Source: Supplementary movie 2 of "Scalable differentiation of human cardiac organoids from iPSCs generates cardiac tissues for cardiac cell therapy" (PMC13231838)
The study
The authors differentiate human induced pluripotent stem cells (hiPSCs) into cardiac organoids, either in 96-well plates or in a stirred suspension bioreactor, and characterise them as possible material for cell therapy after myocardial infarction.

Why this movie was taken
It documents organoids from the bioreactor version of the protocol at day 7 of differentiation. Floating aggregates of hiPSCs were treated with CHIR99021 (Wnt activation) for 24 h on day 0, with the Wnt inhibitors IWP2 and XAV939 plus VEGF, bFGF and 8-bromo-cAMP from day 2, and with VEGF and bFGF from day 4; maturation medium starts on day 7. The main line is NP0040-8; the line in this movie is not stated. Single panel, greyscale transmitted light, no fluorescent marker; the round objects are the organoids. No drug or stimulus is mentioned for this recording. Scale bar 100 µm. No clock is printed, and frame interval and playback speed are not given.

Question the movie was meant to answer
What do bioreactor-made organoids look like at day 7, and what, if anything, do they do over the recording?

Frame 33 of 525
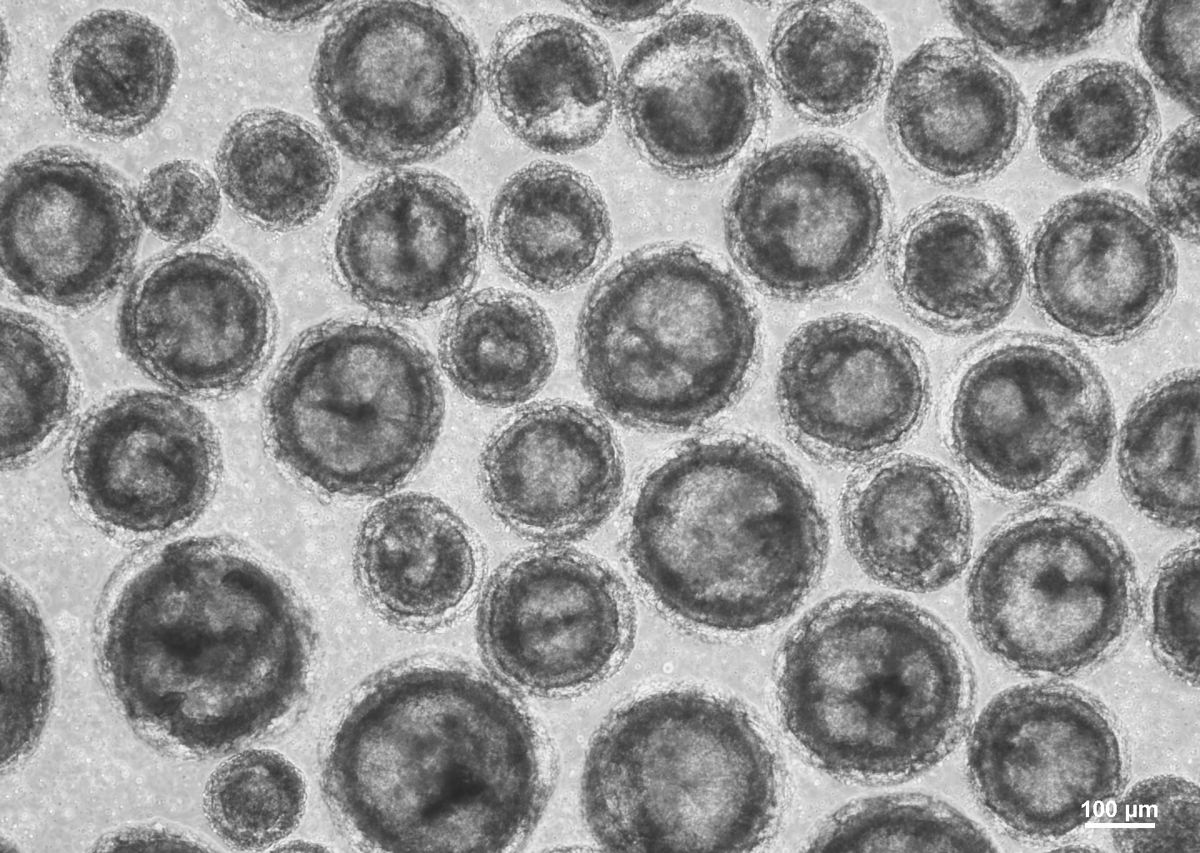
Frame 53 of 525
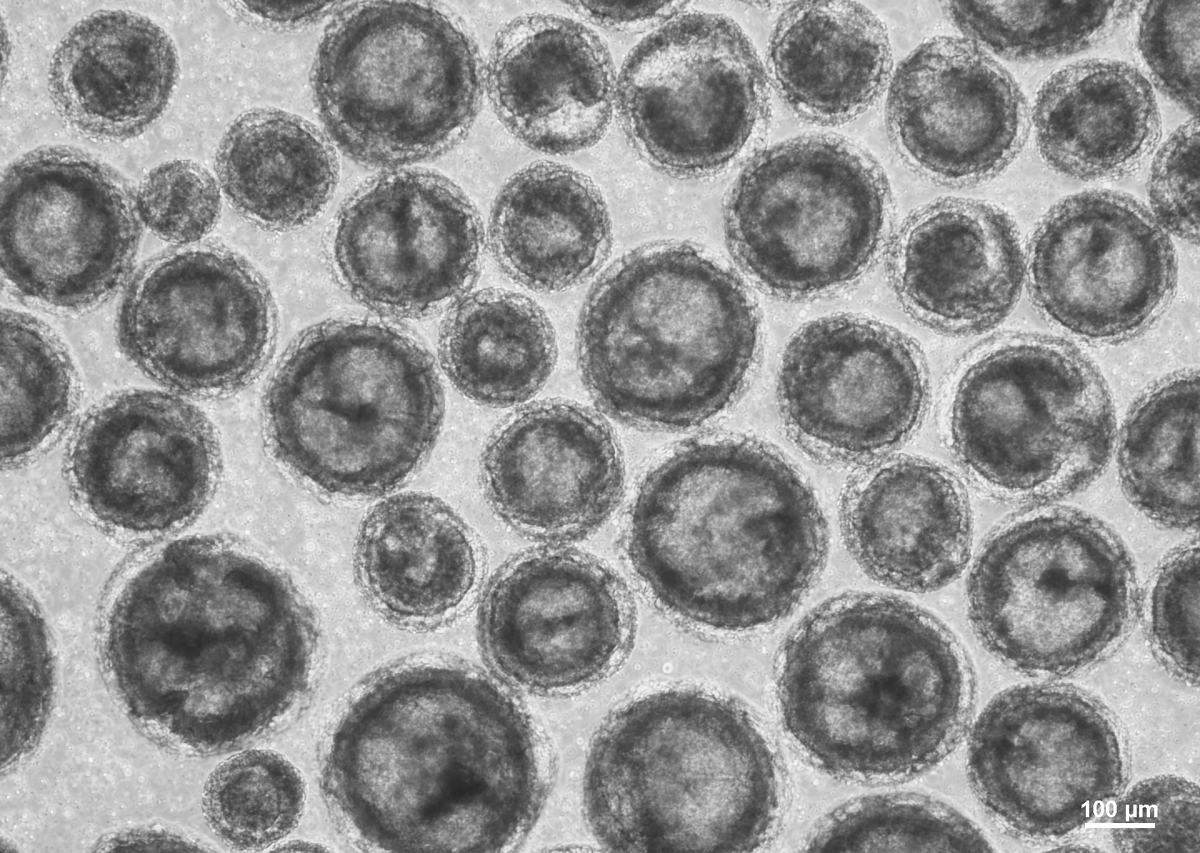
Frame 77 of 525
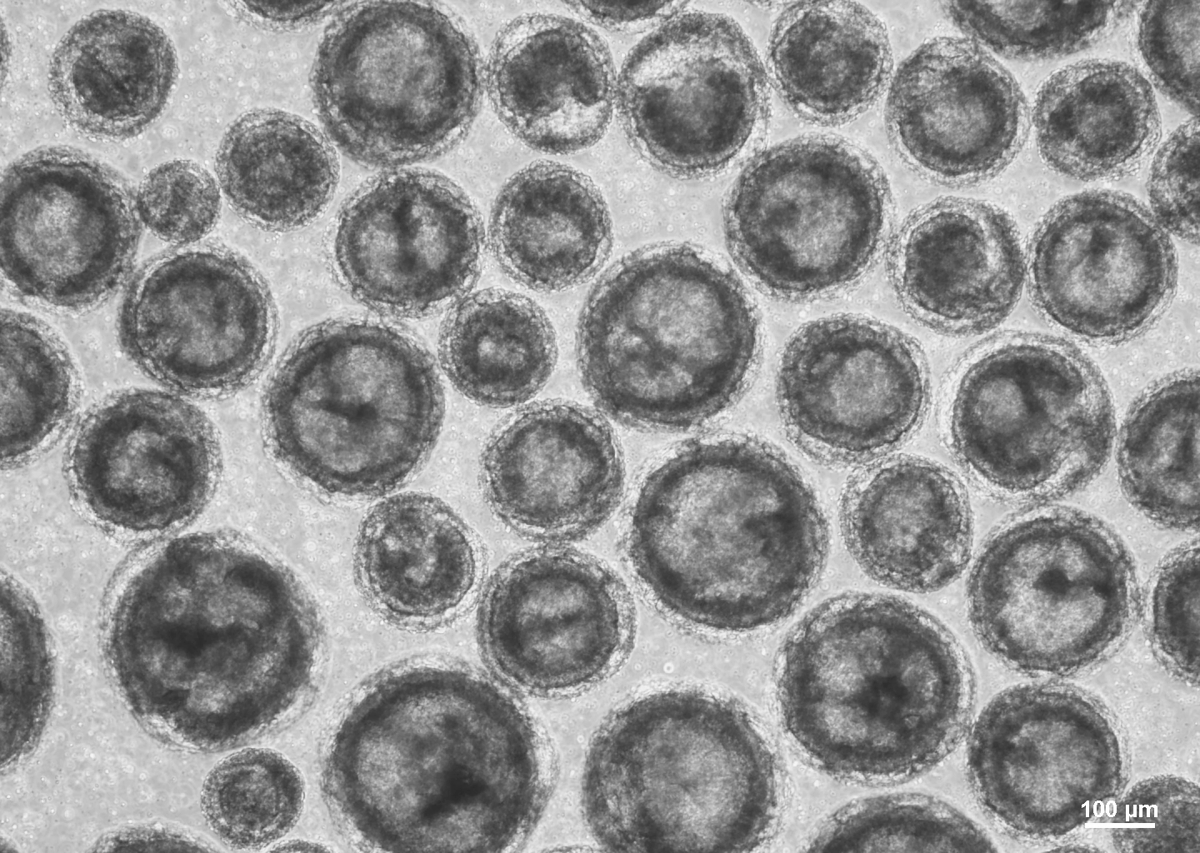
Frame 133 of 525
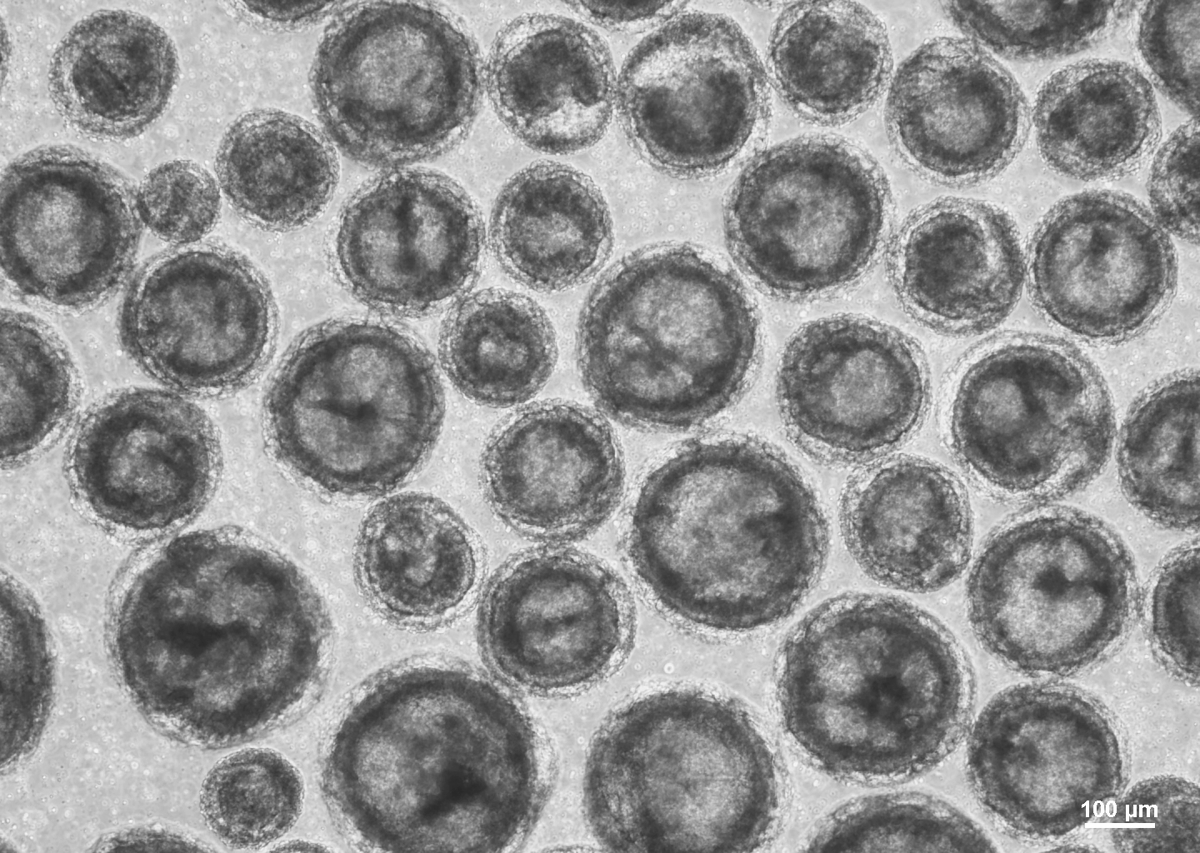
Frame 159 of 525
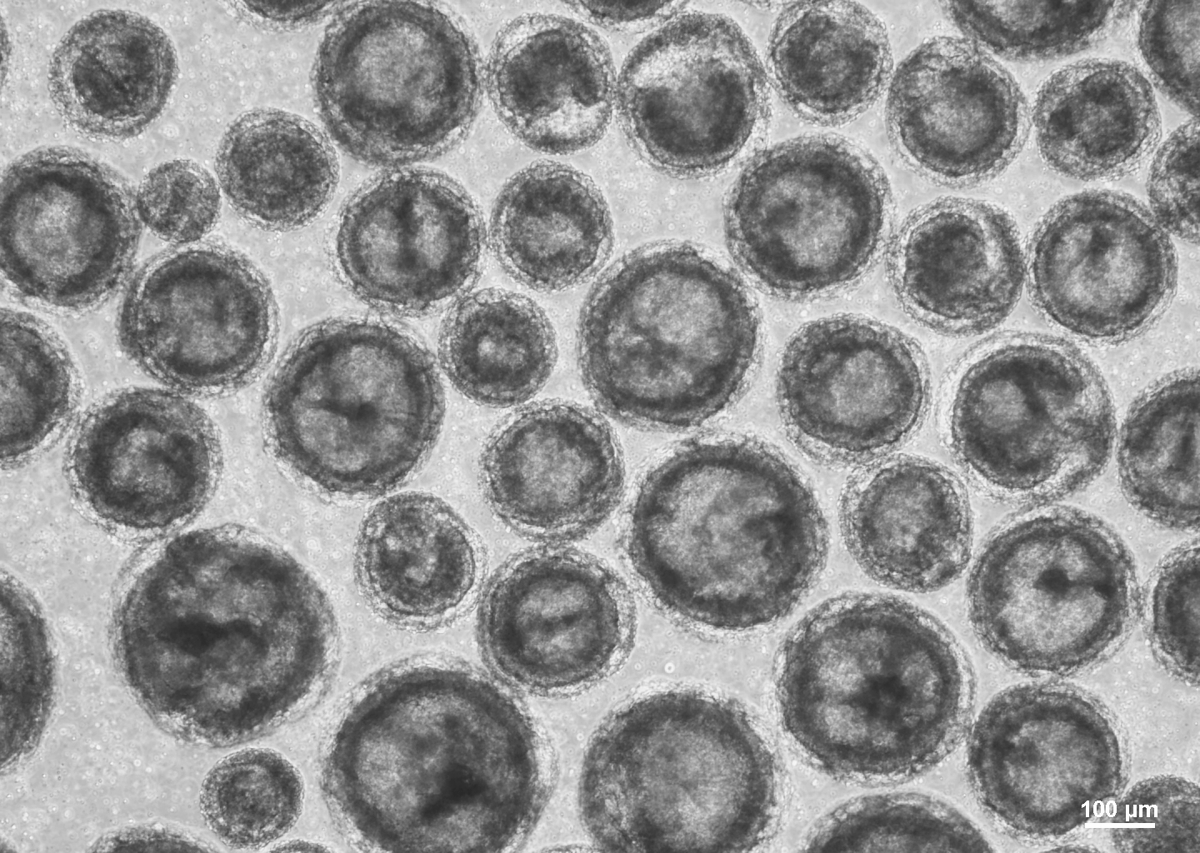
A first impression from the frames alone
Several independent pacemakers slow slightly together during the recording. From the times in my notes, the pale-centred organoid's start-to-start gaps run 40, 44, 45, 45, 45, 46, 43, 47, 45, 47, 48 frames. The drifting organoid goes from a mean of about 57 (first four gaps) to about 60 (last four). The central organoid goes from about 53-55 to 57-60, and the thick-walled one from about 53.5 to 56.5 per beat, averaging over beats I did not list singly. Their phases are unrelated, so a trend in the same direction points to a shared outside influence acting on each pacemaker. Known: pacemaker rate in young cardiomyocytes falls with temperature and also responds to pH and medium. Guess: the dish is cooling on the microscope stage. If so, rates from such movies depend on when filming began, and the spread of rates is partly a spread in sensitivity. The shift is only a few frames, and individual times are uncertain by a few frames.

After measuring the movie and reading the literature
Independent organoids slow about 4% together
In one dish, 37 of 40 separately beating heart organoids slow down during the clip, by about 4% on average once unmarked dropped frames are corrected (the raw frame counts suggest nearly 7%), but whether the dish cooled or the camera clock itself drifted cannot be tested from the movie.

At day 7 almost every organoid in this field beats at its own rate. The reader proposed, from hand timings of four, that several slow slightly together. Two tests the cause needs cannot be run: there is no clock and no temperature record.

The slowing is there in raw frames: intervals lengthen by 6.7% on average, in 39 of 40 organoids. The frames, however, are not evenly spaced in time. At 67 steps the moving organoids jump at once by two or three normal steps, so 79 capture intervals are missing. Disjoint halves of the organoids find the same 67 steps, 30 frames I deleted were all recovered, and a passively drifting organoid not used in the estimate jumps by roughly matching amounts. More frames are missing early, so a perfectly regular organoid would appear to slow by 2.5%.

Restoring the lost time cuts beat-to-beat variation from 3.8 to 2.2% and leaves a slowing of 4.2%, in 37 of 40. It survives trimming both ends (34 of 39), and shuffled beat order never exceeds 1.94%. A cruder first correction left less, in two variants not significantly above zero; I prefer the second because it recovers injected losses exactly. The drift is unrelated to size, position or period, and phases are unrelated.

The cause is unproven. Stem-cell cardiomyocytes slow on cooling and stop near 20.7 C (PMC10098744); 4% needs only about 0.7 C on that relation (my arithmetic). One organoid drifts early on, suggesting a recently moved dish. But a 4% drift of the camera's frame interval would look nearly the same. Rest lengthens more than contraction, which a clock would not do, yet only in 24-26 of 40 organoids with p from 0.02 to 0.18, and contraction speed and rise time are too noisy to decide.

The reader's further idea, that the spread of rates partly reflects different sensitivities, is not supported: one common slope plus jitter reproduces the spread of slopes (p = 0.50), although a cruder test suggested otherwise.

The paper uses this movie only to show that contraction has begun; I found no rate trend or frame loss in the passages, figures and supplement pages checked. Its other movies are too short or show one organoid. This is a modest common drift of a known kind, in one recording, with a warning about uneven frame timing. A timestamped recording with a heated stage and temperature probe would settle it.

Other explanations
1. Dropped frames explain all of it. For: 79 missing intervals, front-loaded, predict +2.5%; the cruder correction left as little as 0.6%. Against: the better one leaves +4.2%, 37/40, with 30/30 injected drops recovered. About 3%.
2. Gradual camera or encoder clock drift of about 4%. For: one common proportional slope suffices. Against, weakly: unit motion per frame shows no steady decline (0.975, 1.008, 1.032, 1.028, 1.022, 1.014, 0.970), and rest lengthens more than contraction in 24-26/40 (p = 0.02-0.18). Per-organoid speed trend -0.3 +/- 2.6% is too imprecise to decide. The brightness ripple sits on a 25-frame comb, so is probably compression and gives no clock (inference). About 30%.
3. Recovery from handling (agitation, medium, pH). For: organoid 29 drifts until about frame 200. Against: slowing continues in the second half. About 15%.
4. Light exposure or intrinsic fatigue. No test possible. About 7%.
5. Chance: under 1%. 6. Mechanical coupling: under 1%; phases unrelated, periods 42-100 capture intervals.

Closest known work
PMC10098744 (passages opened) is nearest: hiPSC-CM beating frequency falls with temperature, 0.026-0.16 Hz/degree in 11 experiments, stopping at 20.7 +/- 2.7 C. Same: rate follows temperature with a shared stop point. Differs: 2D cultures equilibrated 10-20 min at each temperature; no drift within one recording. Left as new: one shared fractional drift in 40 unsynchronised organoids, cause unproven.
Abstract openings only: PMC5618030 (organoid beat tracking), PMC6403385 (inter-beat scaling), PMC13297580 and PMC13665183 (room-temperature storage). None of these excerpts mentions a shared drift or frame loss.

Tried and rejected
Brightness ripple as a mains clock: rejected, 25-frame comb. First dropped-frame estimator: edge-biased high-pass traces, missed some early drops, residual 0.6-3.7%; replaced by a 3-component estimator with cubic detrend, identical at thresholds 1.25-1.6. Contraction speed and rise/fall time as internal clocks: too noisy. Duty cycle: p = 0.09; rest versus contraction: p = 0.02-0.18. Fit-error heterogeneity: not upheld by surrogates. A check failed on a syntax error.

